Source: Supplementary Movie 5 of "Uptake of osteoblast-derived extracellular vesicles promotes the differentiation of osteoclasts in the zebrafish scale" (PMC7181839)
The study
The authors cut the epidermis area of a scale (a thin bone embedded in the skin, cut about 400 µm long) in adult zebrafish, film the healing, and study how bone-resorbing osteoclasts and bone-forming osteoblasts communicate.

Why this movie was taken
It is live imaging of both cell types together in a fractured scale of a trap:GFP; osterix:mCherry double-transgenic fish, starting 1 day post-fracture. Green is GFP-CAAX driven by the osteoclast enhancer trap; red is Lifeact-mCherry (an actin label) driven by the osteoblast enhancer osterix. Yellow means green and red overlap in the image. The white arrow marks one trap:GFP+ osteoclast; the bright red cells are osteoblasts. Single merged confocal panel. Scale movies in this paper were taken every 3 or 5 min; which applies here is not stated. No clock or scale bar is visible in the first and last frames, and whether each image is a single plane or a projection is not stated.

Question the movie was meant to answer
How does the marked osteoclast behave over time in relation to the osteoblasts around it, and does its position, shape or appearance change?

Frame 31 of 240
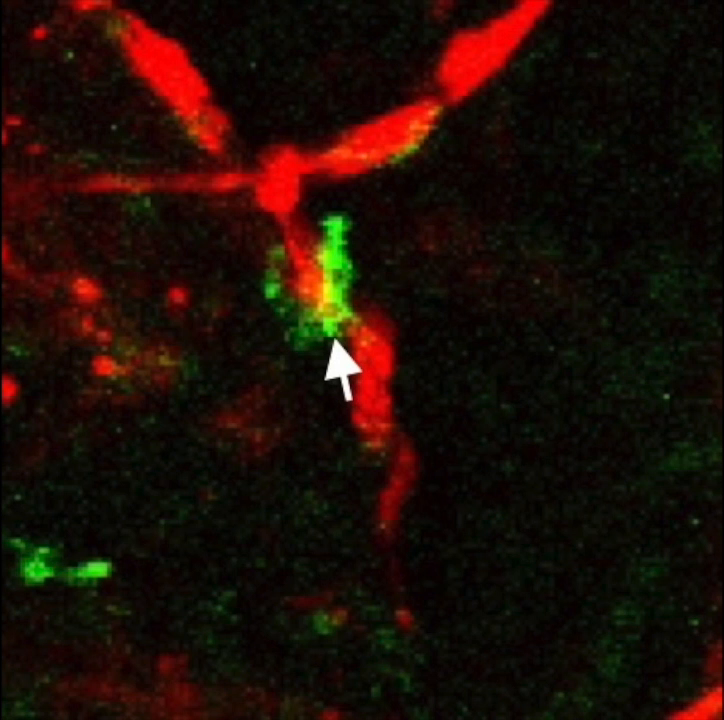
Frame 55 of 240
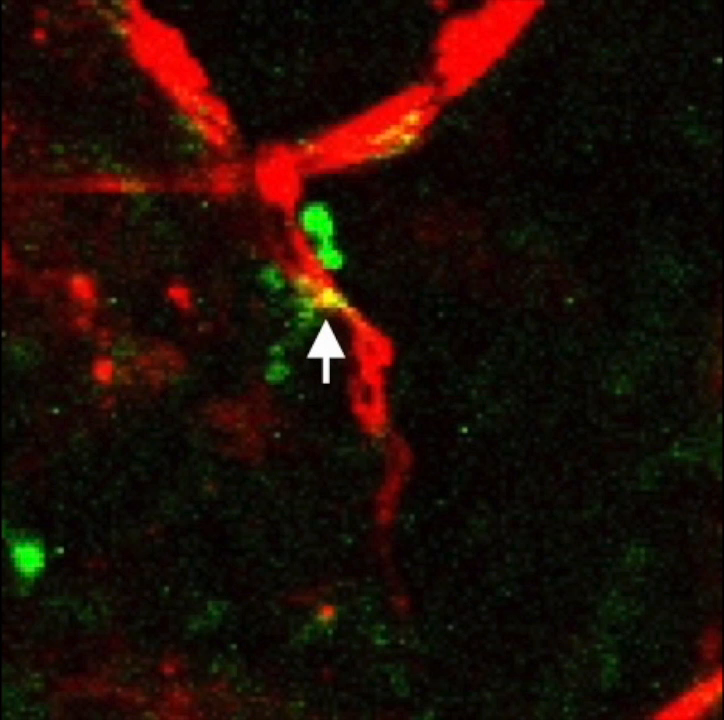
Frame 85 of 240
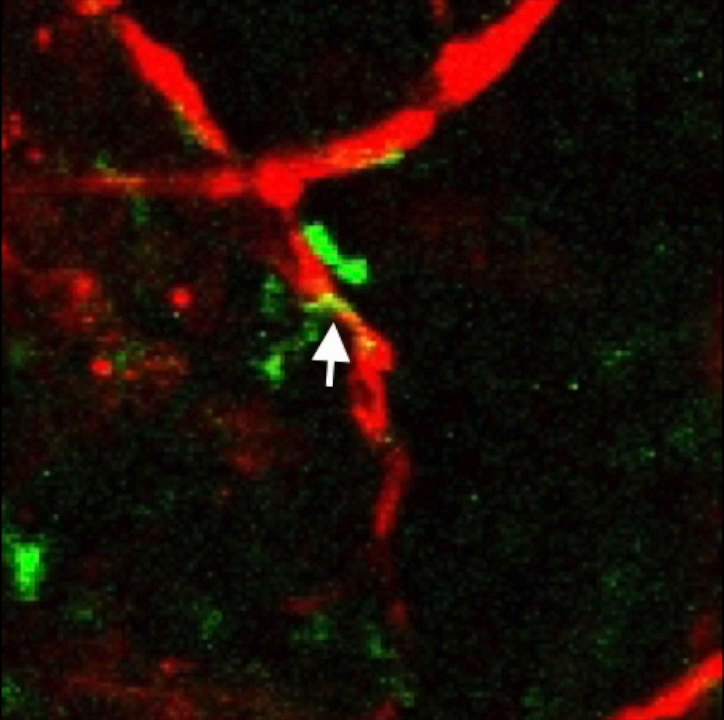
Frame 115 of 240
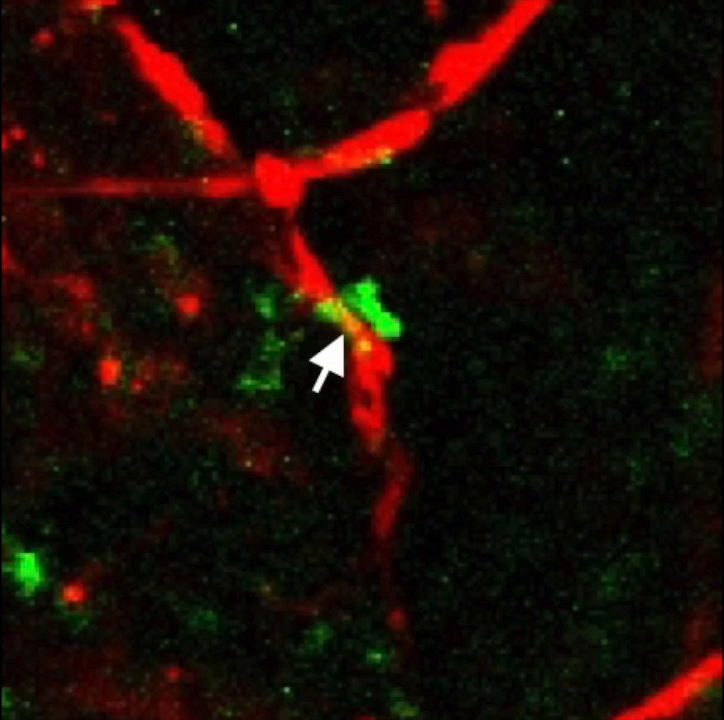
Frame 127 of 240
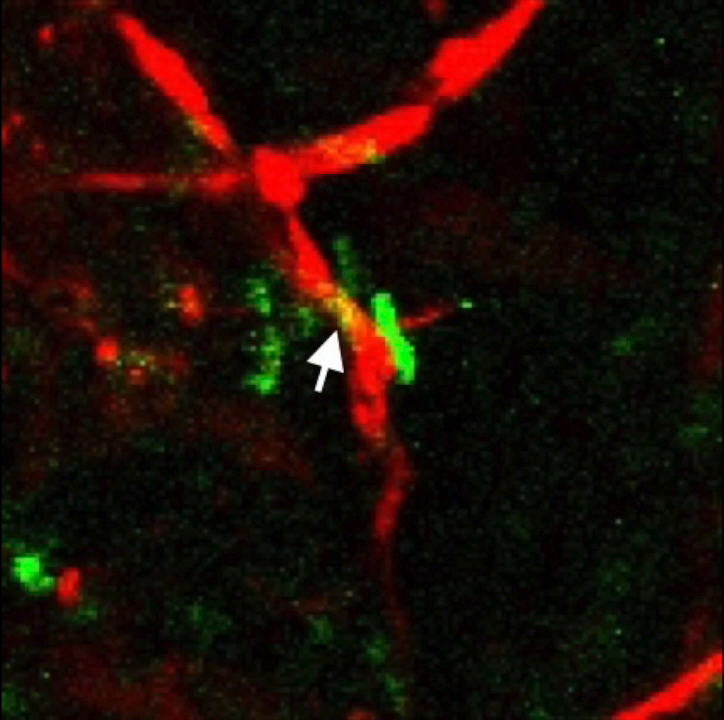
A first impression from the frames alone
One osteoclast appears to split very unequally into a bright compact motile lobe and a dim ragged residual cell. Seen: at frames 28-35 the trap:GFP cell is continuous and straddles the strand, with a bright protrusion toward the junction. A gap opens at 41, closes at 48 and reopens by 55. From then on the lobe is compact and very bright and moves independently, while the GFP at the joint is dim, patchy and nearly stationary. Reversible separation followed by lasting separation resembles slow fission with a thin neck. Inference: this may be osteoclast fission or shedding of a motile daughter. Daughter-cell formation from osteoclasts is known in mice (PMC7938889 is cited in the notes) but is not established here. The unequal brightness could mean unequal membrane partition, or two overlapping cells that differed in expression from the start.

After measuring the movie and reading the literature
One bright cell leaves a dim one, unresolved
In one movie of a healing zebrafish scale, a bright green cell body separates from a dim one; two overlapping cells seem likelier than one osteoclast splitting, but the movie cannot settle it.

First, what is missing. Deciding between one cell splitting and two cells parting needs nuclei, a second membrane marker or an unsaturated z-stack. None exists here. A test I could run, whether bright area is conserved, went against simple overlap: bright area before separation exceeds lobe plus joint afterwards by 25-29%. Fission is therefore neither shown nor excluded.

What is seen, in 1 event in 1 movie: a green mass sits on a joint of a red osteoblast strand. The movie has 40 distinct images. The green bridge between lobe and joint is 207 at f31, 102 at f37, above 230 at f43-49, then 34 at f55 and 15-27 at f61-91, where unrelated background gives 7-8. The lobe then travels off while the joint signal stays.

Three facts weaken the proposed unequal split. Bright and dim zones already lie side by side from f1, and dim-range green at f1-25 is 331-345 against 356-449 after separation. The f37 gap is incomplete and divides equal pieces, so it is not the later bright/dim border. The lobe later comes back to the dim cell (bridge up to 126 at f115) and parts again, so contact in this image need not mean continuity.

Other facts favour caution. The dim pattern is recognisable before separation in 4 of 4 images at f31-49 but in 0 of 5 at f1-25. The f37 neck is deeper than the strict necks of the isolated lobe in 28 of 28 images, which weakens my earlier idea that it was ordinary necking. The joint is sometimes bright itself.

My best explanation, about 65%, is two overlapping cells, a bright motile one and a dim stationary one. The authors say most in vivo images are Z-projections, sort GFP-low and GFP-high cells (Fig. 2), and Movie 6 shows one such pair touching yet distinguishable. That two membranes existed at f1 is inferred. Fission is about 22%.

None of the three other in vivo movies showed a clear detachment in sampled frames. The paper's arrow stays with the dim cell, cited for uptake of a red particle; splitting is absent from passages, legends and Figs 1-4 as viewed. Osteoclast fission with re-approach is known in culture (PMC3349023) and fission in living mice (PMC7938889). Only a fish, in vivo case would be new.

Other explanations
1. Fission or shedding of a motile daughter, about 22%. For: continuous mass before f37; an equal-brightness dumbbell at f37 with a neck deeper than the isolated lobe's strict necks; lasting separation; total green 687-891 before and 601-805 after. Against: brightness already unequal from f1; f37 is not the later border; no thread above background is visible at f61-91; no nuclei. Untested: nuclear content.
2. Temporary or partial membrane sharing, then parting, about 8%. For: repeated contact. Against: no test of mixing is possible.
3. Imaging effects (focus, saturation, compression), about 5%. They can hide internal borders early and could make the f37 gap, but cannot easily explain independent travel of the lobe against the registered strand.

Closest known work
Nearest: PMC3349023 (passages opened), fission of cultured mouse and native rabbit osteoclasts: compartments joined by thin bridges, able to return and fuse again. Same: parting, re-approach. Differs: nuclei and bridges seen there; not fish, not in vivo.
PMC7938889 (passages opened): intravital fission into small motile osteomorphs in mice. Same: a motile product. Differs: identified osteoclasts, two reporters, fate mapping.
PMC7657398 (passages opened): medaka osteoclast fusion in live imaging; no fission in the passages read.
PMC7181839 (source, passages opened): fusion reported, not fission.
Left as new if fission were proved: only the fish, in vivo setting, and only as far as the few searches show.

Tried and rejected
Bright-area conservation as support for two cells: failed, 25-29% shortfall. Claim that the f37 gap is just the bright cell's usual necking: weakened, 0 of 28 isolated-lobe images reach 102 by the strict measure, and the 109-111 values were hand-picked. Dim template at f1-25: 0 of 5 beat the shifted controls. Total green: not discriminating, since both explanations conserve it and pixels saturate. Splits/merges in other movies: not diagnostic. The lower-left pair in this movie becomes one bright blob by f43: fusion or overlap, no calibration for fission.

